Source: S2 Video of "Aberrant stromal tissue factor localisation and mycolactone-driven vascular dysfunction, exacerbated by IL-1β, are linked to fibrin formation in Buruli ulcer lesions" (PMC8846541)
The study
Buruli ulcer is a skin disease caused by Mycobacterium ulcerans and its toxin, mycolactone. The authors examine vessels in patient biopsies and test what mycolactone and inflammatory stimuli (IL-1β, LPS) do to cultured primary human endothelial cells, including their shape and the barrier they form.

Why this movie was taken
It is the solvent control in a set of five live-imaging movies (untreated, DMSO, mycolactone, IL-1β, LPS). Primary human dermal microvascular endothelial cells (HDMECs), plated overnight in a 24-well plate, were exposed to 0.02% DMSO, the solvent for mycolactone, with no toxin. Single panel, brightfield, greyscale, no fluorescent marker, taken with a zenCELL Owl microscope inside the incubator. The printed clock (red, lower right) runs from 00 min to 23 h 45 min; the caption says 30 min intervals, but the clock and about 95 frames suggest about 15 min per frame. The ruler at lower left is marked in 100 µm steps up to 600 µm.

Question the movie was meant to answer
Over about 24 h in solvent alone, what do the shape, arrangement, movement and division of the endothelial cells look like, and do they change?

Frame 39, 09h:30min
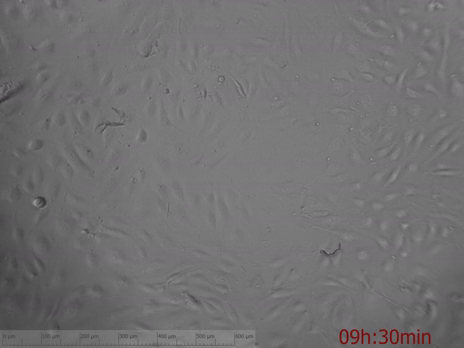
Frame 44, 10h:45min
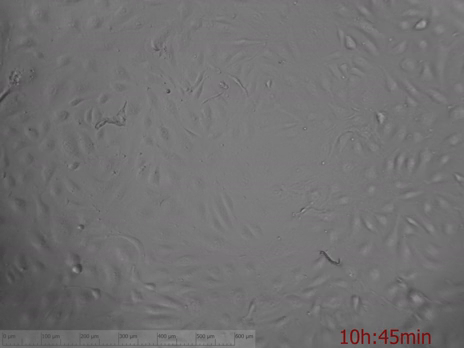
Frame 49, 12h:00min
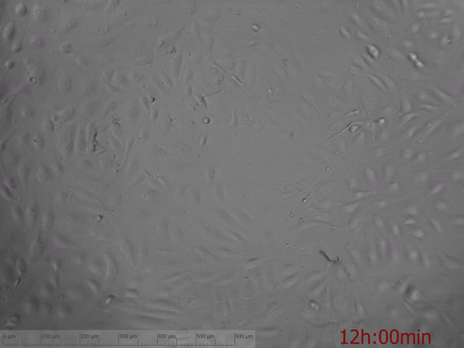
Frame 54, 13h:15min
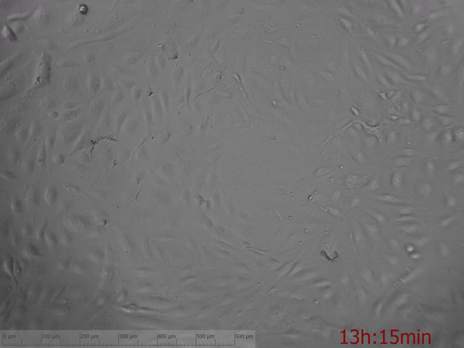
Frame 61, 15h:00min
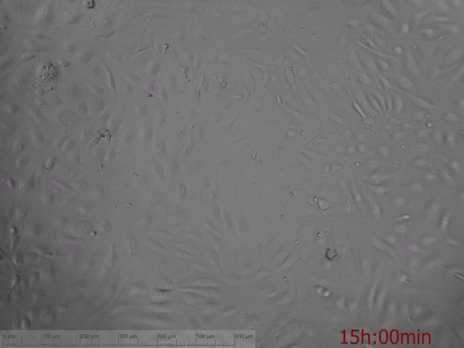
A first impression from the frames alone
Possible division of an elongated cell without full rounding. A flat, aligned cell thickens into a spindle about 150 µm long by 12 h 45 min (frame 52). By 13 h 15 min low bodies lie along the same line, and no sphere is seen in between. Most divisions in this movie go round, doublet, flat. Non-rounding (isthmic) mitosis has been described for elongated endothelial cells and linked to unequal daughters, so two division modes may coexist in this control sheet, chosen by the mother's shape. The inference is that this spindle divided; contraction or tail retraction fits too.

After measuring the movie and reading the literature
Spindle-shaped vessel cell: division without rounding unproven
In a control culture of human skin vessel cells, one long flat cell thickened into a spindle for two frames and two bodies then moved apart in its place, but two lobes could already be measured about an hour and a half before, so a pair of nuclei or cells pulled together and released is a somewhat better fit than a division without rounding.

Whether this cell divided cannot be tested here: there is no nuclear label, and each pixel spans 2.6 µm. What can be seen is one event in one movie.

Most endothelial cells in this control lie flat and divide in a familiar way, rounding, becoming a doublet and flattening within two or three frames. The flagged cell behaves differently. Flat in frame 51, it is a bright-edged spindle about 140 µm long in frames 52 and 53, and by frame 54 has flattened, leaving two bodies on the same line. They move apart from about 46 to 104 µm over frames 54 to 57. The field does not drift and no frame is spliced. The change is more abrupt than the first reader described. The sphere in frame 53, which the reader said would refute the claim, belongs to another flat cell that makes its own doublet in frame 54.

Did one cell become two? The tempo fits mitosis, and no neighbour was seen to supply the second body. But under one measuring rule the cell was already two-lobed in all five frames 45 to 49, against none of 20 frames from three neighbours and none of nine frames from three cells about to divide normally. It was also wider than those cells. This favours two nuclei, or two overlapping cells, pulled together and released. Three results go against that reading: the cell was single-peaked in frames 16 to 34, the lobes merged in 50 and 51, and texture did not match the lobes to the later bodies. An earlier, looser profile found two peaks in two of ten mother frames. I put the pre-existing pair at about 50% and division without rounding at about 30%.

There was no repeat among the flagged objects viewed in the untreated, LPS and mycolactone movies, though not all were viewed. The files offered as mycolactone (S3) and IL-1β (S4) are one recording (correlation at least 0.99 in every frame), although Fig 5D shows different pictures for the two; how this arose is unknown.

The source paper mentions rounded dividing cells only in passing and shows endpoint stills. The nearest work, PMC7619237, defines isomorphic division of elongated endothelial cells but reports robust rounding in ordinary 2D culture. A confirmed case would be a modest exception; this cell does not establish one. The test is a nuclear and membrane label at 2-3 min intervals, first counting nuclei before the cell contracts.

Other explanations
1. Non-rounding (isomorphic) division, about 30%. For: two thick frames then two separating flat bodies match the tempo of ordinary divisions here; single peak in 50-51; no outside source seen for the second body. Against: two lobes in 45-49, unlike mothers; no plate, furrow or doublet; robust rounding reported in 2D; no repeat.
2. Ordinary division with its rounded stage between frames 53 and 54, about 10%. For: one ordinary division shows its round stage in one frame only (205,147, frame 11). Against: still a full spindle in 53, both bodies flat in 54.
3. One cell contracting and a neighbour exposed or moving in, about 10%. For: crowded sheet, three cells within about 100 µm thicken in 52-53. Against: no neighbour track leads to the second body.
4. Imaging artefact, under 2%: two frames, sharp edges, no global change. Video compression smooths the flanks and limits detail.

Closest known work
PMC7619237 (opened, passages read), 'Interphase cell morphology defines the mode, symmetry, and outcome of mitosis'. Same: elongated endothelial cells can divide while keeping their interphase shape ('isomorphic'), with unequal daughters. Differs: in vivo, in 2.5D/3D, or on 2D micropatterns when rounding is disrupted; human endothelial cells in ordinary 2D culture are reported to round robustly (aspect ratio about 1). Left as new only if this cell divided: one unlabelled HDMEC in plain 2D.
PMC4610218 (zebrafish sprout division) and PMC8835708 (multinucleated endothelial cells in human aorta): search results only, not opened; the latter is a lead for the binucleate reading.

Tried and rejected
Drift or splice: none. Sphere in frame 53 as the spindle's own rounding: rejected by tracking. Matching the bodies to earlier lobes by smooth versus granular texture: failed on measurement. Free-angle profiles of mothers used a different rule from the target's; replaced by one fixed rule for all. The axes and centres there were still set by hand, with jitter of 2 px and 10 degrees. Automatic search for brief elongated objects recovers the target in frames 52 and 53 and gave no second convincing case among those viewed; not all flagged objects were viewed. S5 at (420,215), frames 58-61, and (271,180), frames 32-35, show elongated, incompletely rounded mothers, but each passes through a thick or doublet stage.

